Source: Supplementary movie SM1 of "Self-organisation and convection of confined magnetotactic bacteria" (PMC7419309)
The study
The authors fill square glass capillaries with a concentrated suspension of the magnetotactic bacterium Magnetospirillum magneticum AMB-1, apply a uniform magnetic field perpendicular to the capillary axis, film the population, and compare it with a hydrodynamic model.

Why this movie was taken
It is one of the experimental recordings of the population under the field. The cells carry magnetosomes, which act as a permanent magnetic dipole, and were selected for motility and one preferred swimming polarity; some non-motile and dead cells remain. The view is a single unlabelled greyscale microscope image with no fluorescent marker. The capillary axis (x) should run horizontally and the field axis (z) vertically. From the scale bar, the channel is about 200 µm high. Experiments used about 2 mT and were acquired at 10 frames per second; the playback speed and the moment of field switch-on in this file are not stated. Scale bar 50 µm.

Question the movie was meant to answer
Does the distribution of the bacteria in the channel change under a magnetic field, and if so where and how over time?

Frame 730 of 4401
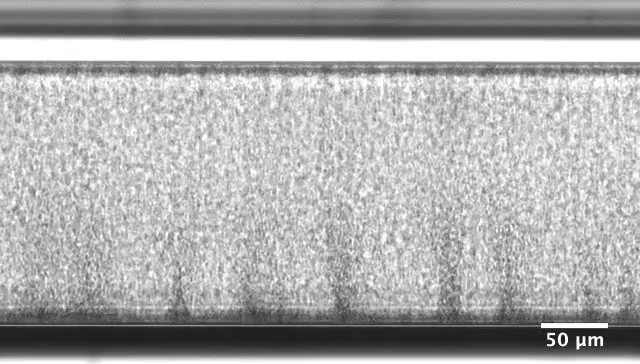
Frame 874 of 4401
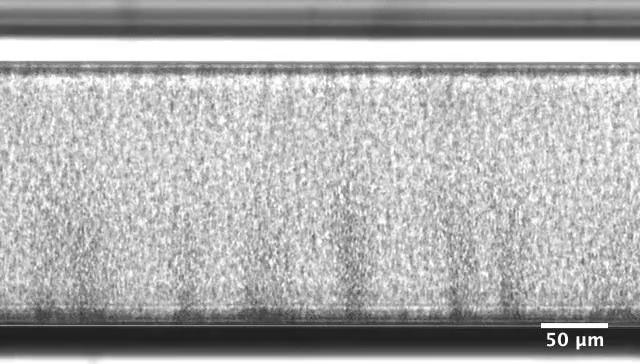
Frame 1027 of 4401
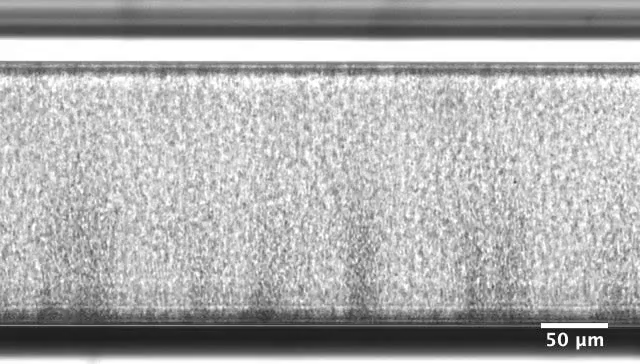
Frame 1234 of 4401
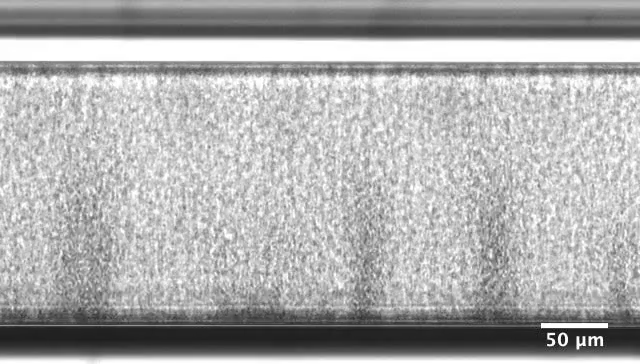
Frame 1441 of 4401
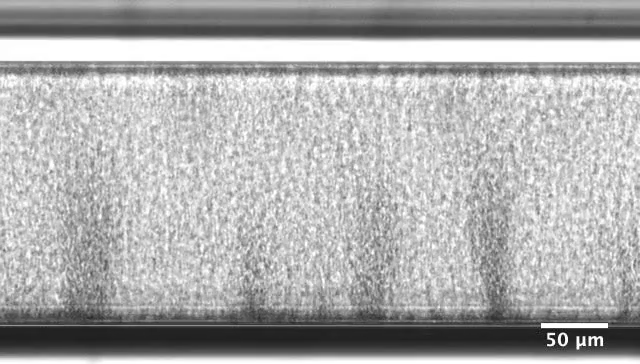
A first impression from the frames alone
Fewer plumes without matching growth of the survivors: the coarsening seems not to conserve visible cells. Seen: about seven or eight columns near frame 628 are reduced to one broad central plume and one pale end plume by frame 4393. The survivors are still about 90-100 µm tall and not obviously several times darker or wider, and the bare wall between them does not look thicker. Inference: simple merging should load the captured cells into the survivors. Some cells may instead return to the bulk, leave along the capillary, move to another depth or lose motility. Brightness is not linear in cell number, so this is a lead and not a measured deficit.

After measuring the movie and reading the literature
Merged bacterial plumes do gain their neighbours' darkness
As eight dark plumes of magnetic bacteria become two, the survivors grow several-fold in total darkness, so merging shows no large loss, although a slow fading of about a tenth, also seen in plumes that are not merging, remains unexplained.

The first reader saw many plumes of magnetotactic bacteria reduced to two, with survivors that seemed not to have grown, and asked whether cells went missing. The fall in number is real. The missing growth is not.

First, what cannot be tested and what counts against me. Darkness is not calibrated to cell number and shows one projection. Lower-channel darkness relative to the upper channel falls 9-14% between frames 625-865 and 4000-4401, and the wall strip falls about 12% from its peak. A loss of roughly a tenth is therefore not excluded. But SM1, two settled plumes that do not merge, fades by 13%, so such fading is not tied to merging. Its cause is untested.

Segmented columns fall from 8 at frame 625 to 2 by about 3265. At frame 625 they hold 81-668 optical-density pixels each; both of the two survivors at frame 4241 are far larger, 2794 and 1519. They are two to six times wider than early single plumes, taller (about 113 and 98 um), and their peak darkness has about doubled. Total plume darkness over the bare columns is higher late than early in 4 of 4 choices of base level, by 28-52%. While the count falls from about five to two the total stays between 6073 and 6729. Erasing one survivor would cut a late frame by 30%, so a loss of that size would be visible.

Where do the plumes go? By eye on the space-time plot, 6 of the 8 feed or become the two survivors, 1 is ambiguous and 1 goes to the right edge; automatic tracking confirmed one joining and broke at the rest. That merging accounts for the growth is seen; that paler gaps mean recruited cells, and that darkness means cells, is inferred.

SM3 is the one other experiment with coarsening: both walls together rise about fourfold and end about 6% below their peak, the top wall alone 12% below. Height misleads: in simulation SM4, clusters fall 11 to 6 with median height up only about 15%, and supplement Fig. S9 shows merged plumes capped near the upper wall.

The paper already says plumes merge into larger ones with more swimmers and shows it as a space-time plot. Bacterial bioconvection coarsens similarly. I found no darkness budget in print, and mine only supports the published account. Ordinary merging with recruitment is about 85% likely; the claimed non-conserving coarsening is not real at the size suggested.

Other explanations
1. Merging itself loses a large share of cells (about 3%). Against: plume total is higher late than early in 4 of 4 base choices.
2. A slow small net loss or upward return, about 10%, unrelated to merging (about 35%; compatible with the best explanation). For: lower channel minus upper -9 to -14%, and SM1 -13% without merging; published flow recirculates (Fig. 3). Against: glass and exposure drift are of similar size; the rise in the upper channel is only about a third of the lower fall.
3. Cells leave the view (about 10% as a minor contributor). For: x=560-640 px falls from 278 to about 0 OD px. Against: under 5% of the final total.
4. Motility loss or change of depth as main cause (about 3%). For: the left plume's peak declines after about frame 2160. Against: its content stays at 1880-2203 OD px over frames 1281-4401.
5. Large deficit hidden by non-linear darkness (about 4%). Dense plumes normally under-report cells, which would exaggerate a deficit, but no calibration exists.

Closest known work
PMC7419309 (opened): same movie and system; states merging into larger plumes with more swimmers. Left as new: only an uncalibrated darkness budget for the experiment, which supports it.
PMC12806025 (opened, passages): B. subtilis bioconvection plumes coalesce into larger ones (diameter about 130 -> 200 um). Same coarsening with growth; differs in being driven by gravity and aerotaxis.
PMC6841940 and PMC5121419 (abstracts only): droplet vortex of magnetotactic bacteria; fusion of magnetic microswimmer clusters.

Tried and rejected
Peak counting of the near-wall profile (5-11 peaks, counts substructure). Counting simulated swimmers by inked pixels (dot colour changes). Glass-normalised absolute darkness (glass drifts). Automatic branch tracking (broke at most junctions). My first wording, 'no sign that bacteria go missing', was too strong: the lower-minus-upper measure and SM1 both show about a 10% decline. I had also written that the largest count drop follows the last exposure jump; it does not.

